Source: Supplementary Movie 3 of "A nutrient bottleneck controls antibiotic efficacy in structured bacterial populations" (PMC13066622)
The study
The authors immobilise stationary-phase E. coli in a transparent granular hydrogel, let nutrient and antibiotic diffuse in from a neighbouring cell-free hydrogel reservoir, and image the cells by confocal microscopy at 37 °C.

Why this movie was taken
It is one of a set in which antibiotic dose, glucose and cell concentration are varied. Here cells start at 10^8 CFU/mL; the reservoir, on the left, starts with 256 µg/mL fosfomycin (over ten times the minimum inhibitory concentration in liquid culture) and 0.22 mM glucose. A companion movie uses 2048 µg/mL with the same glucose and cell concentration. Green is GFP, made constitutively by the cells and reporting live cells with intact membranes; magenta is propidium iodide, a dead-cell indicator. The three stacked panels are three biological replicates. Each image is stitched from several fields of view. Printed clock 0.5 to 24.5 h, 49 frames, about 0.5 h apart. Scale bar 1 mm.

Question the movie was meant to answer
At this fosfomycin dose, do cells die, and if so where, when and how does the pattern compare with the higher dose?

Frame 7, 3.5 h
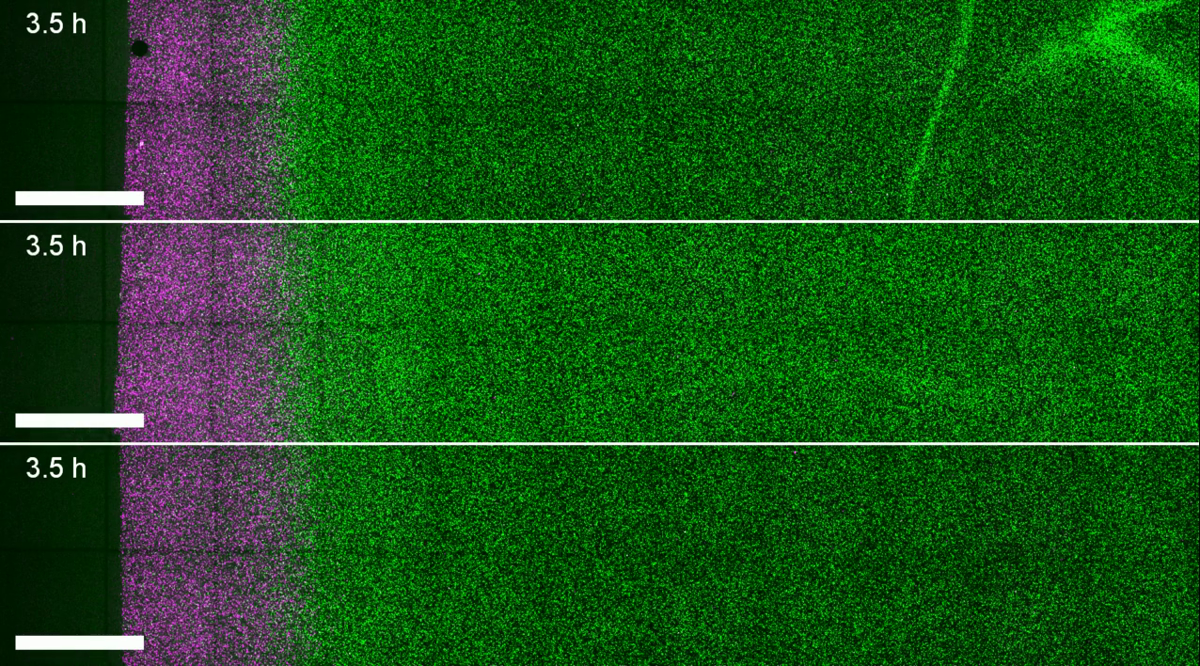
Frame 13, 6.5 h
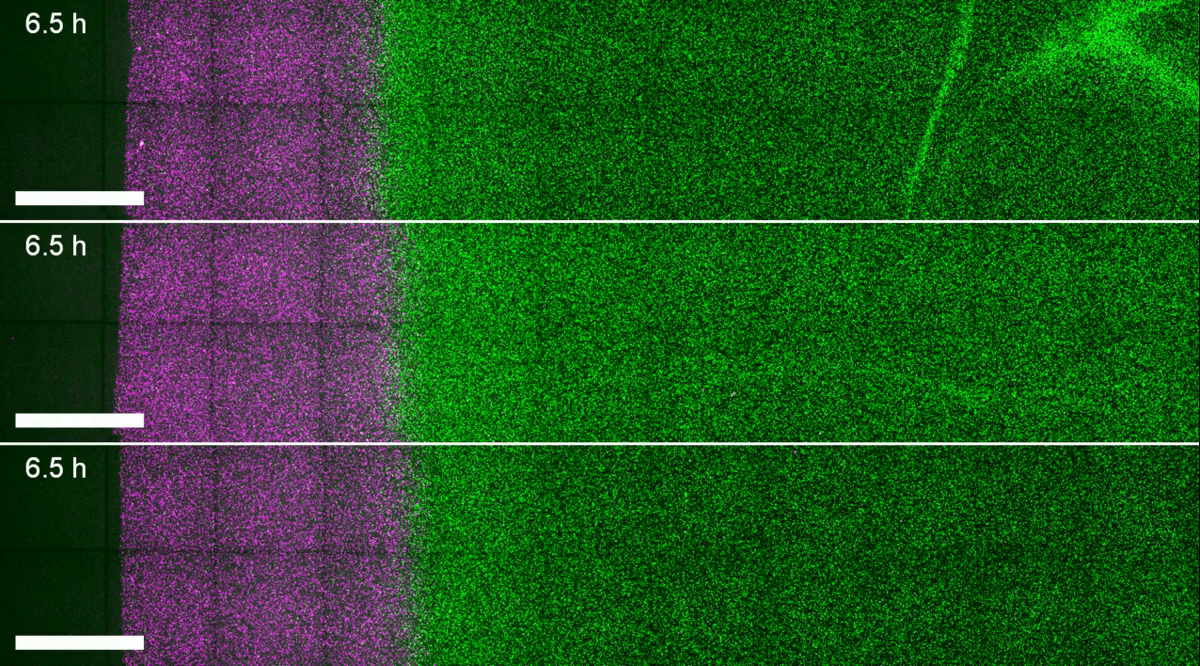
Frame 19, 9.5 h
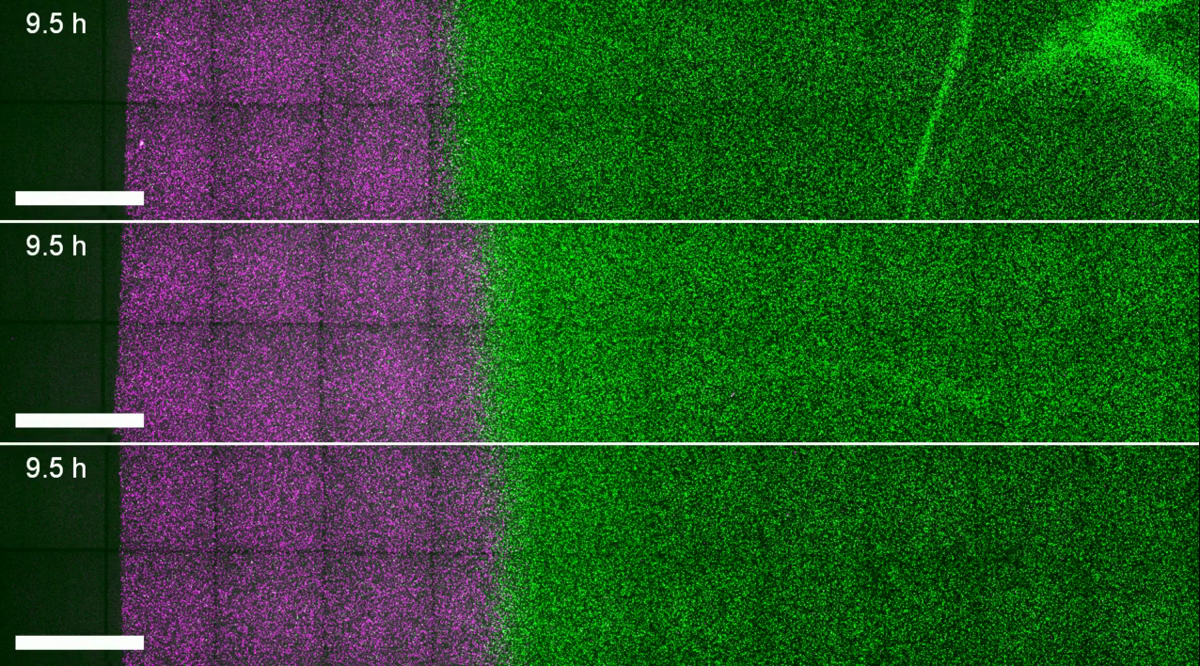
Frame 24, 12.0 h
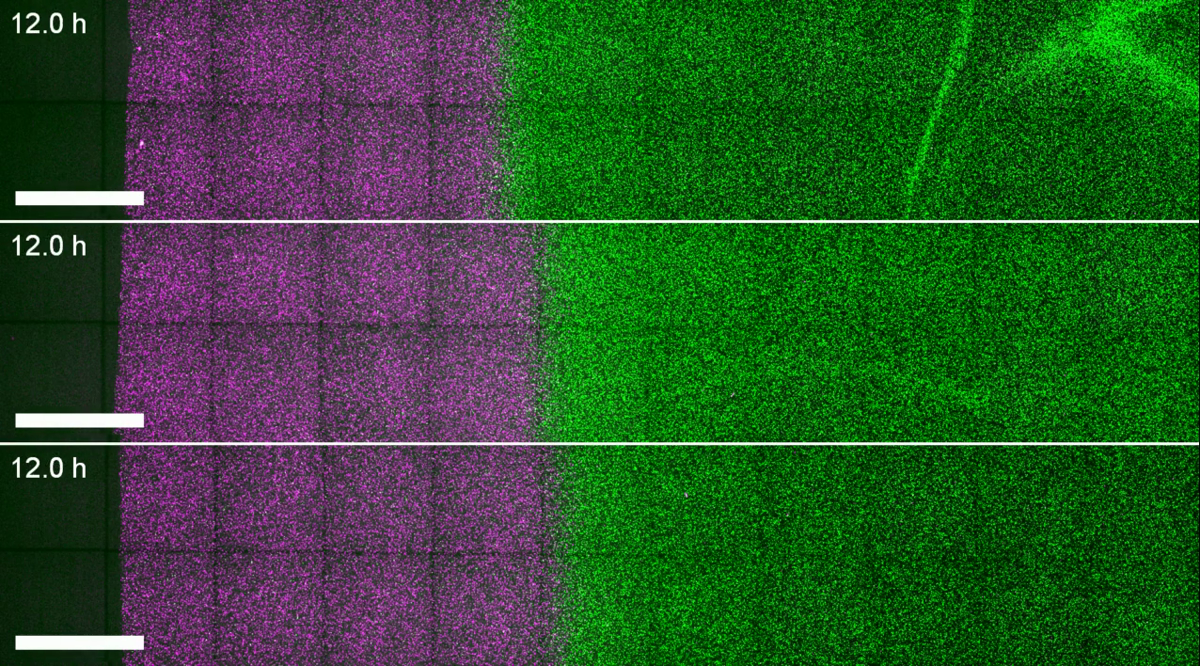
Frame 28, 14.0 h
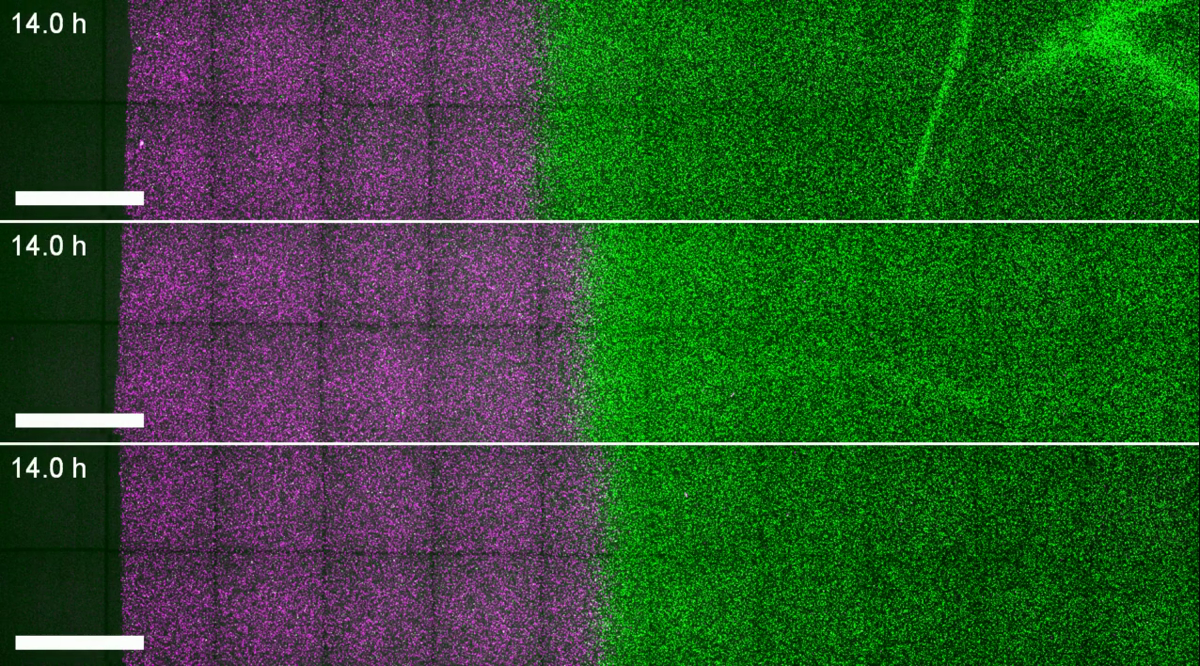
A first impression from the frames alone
A travelling band of brighter GFP precedes death. Seen: cells just ahead of the edge brighten to about 1.4-1.8 times their start, and the band moves with the front until those same layers become propidium iodide-positive. From the notes, the companion with drug but no glucose lacks the band, so drug alone does not make it. Inference: cells feed and make GFP and cell mass for a time despite MurA inhibition, so the band may be a live map of nutrient arrival and a predictor of which layer dies next. Stress-induced changes in fed cells, or better GFP maturation with altered oxygen or pH, could also brighten them.

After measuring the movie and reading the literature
Green band ahead of death is largely haze
A band of brighter green does run just ahead of the dying bacteria, and the paper already plots it, but in this movie much of it can be accounted for by fluorescent protein leaking from burst neighbours and spreading forward rather than by living cells growing.

What could not be done comes first. Whether living cells themselves brighten needs raw full-resolution images or a reporter that cannot leak; these compressed movies cannot decide it, and the densest population argues against leakage alone.

The band is real. It runs ahead of the death edge in 3 of 3 replicates, appears in 4 of 4 other glucose-plus-drug movies opened and is absent in the one with drug alone. It is not new: Fig. S7 plots it for this very condition, and the authors call it an enrichment zone made by growing cells, in line with liquid cultures that gain about half their mass before lysing.

Two results complicate the growth reading. First, brightening before death is not a fixed step. Layers dying at 2-3 h, nearest the glucose, brighten 2-6% in 6 of 6 replicates of Movies 2 and 3; layers dying at 5-7 h by 27-59%; the last by 70-100%, drift included. Brightness is therefore not a threshold for death, though lag or slow GFP maturation could hide early growth.

Second, much of the rise behaves like haze. Dark gaps and bright cells gain similar amounts while texture barely changes, and the empty reservoir turns green only when cells die. I let each dying layer release its GFP, fitted the spread to the reservoir alone, and predicted the band unseen. At the edge the prediction gave more than half of the extra green in 18 of 18 replicate-times of Movies 2 and 3; 1 mm ahead, in 8 of 9 for Movie 3 but only 3 of 9 for Movie 2. The best diffusivity was 0.2-0.4 mm2/h in 12 of 12 replicates, with wide tolerance, and the amount released matched the cells' starting GFP.

Results against leakage: in the ten-fold denser population the band is narrow and about three to four times brighter than predicted at its edge, and its reservoir implies cells released 1.4-2.3 times their starting GFP, as fed, growing cells would. The dark floor drops across the front, which a smooth haze should not do. Texture gain reached 1.28 in one replicate of Movie 2. Texture was almost flat in the dense movie too, so display clipping may mask real brightening. Movie 4 gave no usable band test.

Conclusion: the observation is confirmed and already in the paper. The growth interpretation is partly supported; in this movie leaked GFP is likelier to be the larger part. 'Predicts which layer dies next' fails for the first layers and adds little beyond front position. What is left is a caution against reading Fig. S7 as cell density, a quantitative use the authors themselves avoid.

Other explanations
1) Growth before death (authors' reading), ~30% as main cause in Movies 2-3. For: needs glucose; liquid OD rises ~1.5x before lysis (Fig. 3B); model peak ahead of front (Fig. 3G); narrow bright band in Movie 5; glucose without drug brightens strongly near the interface (Fig. S8); leak under-predicts Movie 2 at 1 mm in 6 of 9. Against: near-additive rise; layers dying at 2-3 h brighten 1.02-1.06x in 6 of 6 replicates of Movies 2-3, although the model has every layer reach 1.5x. Lag or slow GFP maturation could explain that. 2) Leak alone, ~8%: fails Movie 5. 3) Stress, oxygen or pH effect on GFP: untested, ~10% contribution. 4) Focus, bleaching or display artefact as origin: <5%, because the band tracks the front in every replicate. But clipping of cell pixels before down-sampling could make true brightening look additive; Movie 5 texture was also almost flat where leak cannot explain the band, so the texture test is not decisive. 5) PI bleed-through: against, no red ahead of the front.

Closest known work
PMC13066622 (source, opened): same band, read as growth before killing; left over here is the leak estimate and the missing brightening of first-dying layers. PMC10333910 (opened, passages): beta-lactam-treated E. coli elongate before lysis so biomass rises then falls; same growth-then-lysis logic, but another drug and no spatial band. PMC8372035 and PMC3182251 (abstracts only): single-cell beta-lactam lysis; GFP diffusion inside E. coli.

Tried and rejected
Paired pixel regression of cell brightness: cell patterns decorrelate over hours in most Movie 3 blocks, so slopes not used; texture gain 1.00-1.01 (rep 2), 1.07-1.17 (rep 3), but 1.12-1.28 in Movie 2 rep 2, which goes against pure haze unless it is drift; rep 1 values 1.45-1.65 rest on an unreliable first frame pair. Decay length x speed as a constant: 0.08-0.38 mm2/h, too scattered. Joint reservoir-plus-dead-zone model: works in Movies 2-3, fails in Movies 4 and 5. After drift correction the reservoir-only model over-predicts some early points (rep 1, 6.5 h: 26 predicted, 14 seen). Six literature searches found no report of GFP diffusing ahead of a lysis front.

